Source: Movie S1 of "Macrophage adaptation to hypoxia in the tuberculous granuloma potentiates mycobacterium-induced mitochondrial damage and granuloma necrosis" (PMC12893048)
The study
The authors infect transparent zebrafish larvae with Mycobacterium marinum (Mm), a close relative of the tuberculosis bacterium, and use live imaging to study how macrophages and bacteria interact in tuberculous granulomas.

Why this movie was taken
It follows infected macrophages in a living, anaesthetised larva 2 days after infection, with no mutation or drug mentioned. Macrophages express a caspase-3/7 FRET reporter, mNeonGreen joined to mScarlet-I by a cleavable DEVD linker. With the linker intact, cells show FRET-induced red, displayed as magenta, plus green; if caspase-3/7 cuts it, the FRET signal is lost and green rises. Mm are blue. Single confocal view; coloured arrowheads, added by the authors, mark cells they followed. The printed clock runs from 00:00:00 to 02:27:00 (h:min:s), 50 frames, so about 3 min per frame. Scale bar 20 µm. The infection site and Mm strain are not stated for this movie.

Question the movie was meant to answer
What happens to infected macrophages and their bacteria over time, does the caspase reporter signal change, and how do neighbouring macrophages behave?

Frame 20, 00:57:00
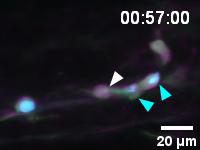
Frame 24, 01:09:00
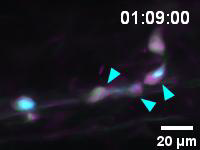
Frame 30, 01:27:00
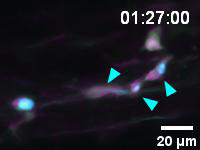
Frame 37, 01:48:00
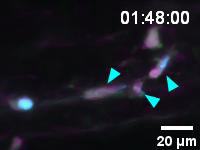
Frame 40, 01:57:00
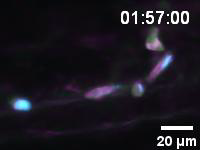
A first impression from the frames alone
An initially Mm-poor macrophage probably acquires Mm along a long arm, which holds them for about 50 minutes before they reach the cell body. Seen: the oval cell has little or no Mm at the start. After its arm has been in the junction for tens of minutes, the junctional Mm divide (0:57-1:06), Mm persist in the strand until about 1:57, and Mm are clear in the cell front only from 2:00, as the strand shortens. Inference: bacteria are taken up at the arm and carried in by retraction. The slow delivery is unusual for simple phagocytosis of a nearby particle, and the corpse was no longer distinct by then. The donor could therefore be the living infected neighbour rather than the dead cell, or the Mm-bearing strand could belong partly to that neighbour.

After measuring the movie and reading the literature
Bacteria wait in a macrophage's arm before entry
In one macrophage in one living zebrafish larva, bacteria from a cluster of dying and infected macrophages sat in an arm-like strand for roughly 45-50 minutes and then moved into the cell body within a few minutes, most simply explained as slow engulfment of material from the dead cell.

What could not be tested comes first. No data here identify the donor, the owner of the strand during the wait, or whether the bacteria were enclosed. The only test of ownership available, whether strand bacteria move with one cell or the other, gave no answer for frames 23-38. Everything below concerns one cell in one movie.

An apoptotic infected macrophage turns green from about 0:12. An oval macrophage to its left has no detectable bacteria (0.3 units per pixel, frames 1-19). Its arm reaches the cluster by about 0:33, while green corpse fragments are still visible there. Between 0:54 and 1:09 one patch of bacteria separates into a lobe at the junction, which stays with a second infected macrophage, and a lobe in the strand. The strand lobe stays about 12-13 um from the oval cell's centre for roughly 45-50 minutes (13 of 16 frames beyond 11 px). Three frames are exceptions. Then, in 3-9 minutes around 1:51-1:57, the gap falls to about 4 um and stays there (11 of 11 frames). Bacteria and body then drift together (rho 0.81), and the strand's reporter is about half its earlier level. Body signal reaches 14.8 units per pixel. An unrelated infected cell shows no matching step.

So the observation is confirmed. The interpretation is partly supported: gain of bacteria after a stay in the strand is seen; uptake at the arm and retraction are inferred. Entry is a rapid step, not steady carriage, which fits retraction or cell movement. The first reader's argument that slowness points away from simple phagocytosis is weak. Zebrafish microglia engulf apoptotic neurons at branch tips, and macrophage pseudopods hold and slowly carry Salmonella. A living donor stays possible only because the authors' own outlines place an infected macrophage on the dying one from time 0.

The source paper already shows this cell as uninfected, 'being infected' at 78 minutes, then infected at 129. It does not describe the arm or the wait in the passages and legends I read. Its other illustrated efferocytosis, Fig 2E, is whole-cell engulfment without a visible long arm, so this route cannot be called usual. Its efferocytosis clock (median 15 min) marks engulfment; here entry into this one recipient's body came about 1 h 40-45 min after caspase activation, but another infected macrophage was also marked as engulfing the corpse, so there is no conflict.

Verdict: one mycobacterial example of arm-mediated efferocytosis, a new case of a known kind, modest interest.

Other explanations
1. Transfer from the LIVING infected neighbour. FOR: overlaps the corpse; strand Mm separate from its patch at frames 20-24; live-to-live transfer exists elsewhere. AGAINST: a caspase-positive corpse at the same spot minutes before; authors read efferocytosis. No direct evidence. Probability 0.17.
2. Strand belonged to the neighbour until a late hand-over at frames 38-40. FOR: strand Mm do not track the oval body during the dwell, and entry is abrupt. AGAINST: strand Mm do not track the junction cell either; the authors assign the cell as being infected at 78 min. After frame 40 the Mm are with the oval body. Probability 0.17.
3. Mm already in the oval cell out of plane. AGAINST: 0 of 19 early frames above 2.5 per px. Probability 0.03.
4. Display or arrowhead artefact. Affects frames 23-39 only; authors' separate blue channel shows Mm in the cell at 129 min. Probability 0.03.

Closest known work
Nearest: PMC9674339 (opened). Zebrafish microglia engulf apoptotic neurons at tips of about 20 um branches (about 70% of engulfments) and move phagosomes to the soma; branches retract at about 3.6 um/min. Same arm-tip uptake in the same animal; differs in cell type and no bacteria. What is left as new: one mycobacterial example with a measured 45-50 min wait in the strand.
PMC12402336 (opened): pseudopod tips take up Salmonella and carry them inward at about 0.12 um/min without immediate retraction, so long residence in an arm is precedented; our entry step is faster.
PMC12893048 (source, opened): same cell, same event as uptake of a dying infected macrophage.
PMC4786427 (opened): Francisella/Salmonella pass between live macrophages in culture; cites M. bovis transfer between macrophages (Onfelt 2006, not opened).
PMC6746390 (opened): tethered neutrophil-to-macrophage conidial transfer in zebrafish, donor alive.
PMC4509513, PMC4819607 (passages opened): engulfment of apoptotic macrophages in Mm granulomas; no arm timing in passages read.
Davis and Ramakrishnan 2009 not found in search, not read.

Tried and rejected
- Green/red in the strand as corpse tracer: rejected, Mm display as cyan and frames fringe green/magenta (oval 1.25, 0.74, 1.20 in frames 13-15).
- Mm conservation between junction and oval: rejected, box catches the upper cell.
- Body Mm rise in frames 23-39: discounted, arrowhead chroma.
- Motion test for strand ownership during dwell: uninformative.
- Steady slow transport along the arm (my first average, about 17 um in 70 min): rejected, movement is dwell then a rapid step.
- Display change: rejected by the left cell.
- Repeat in other movies: none comparable; Fig 2E event does not show it.

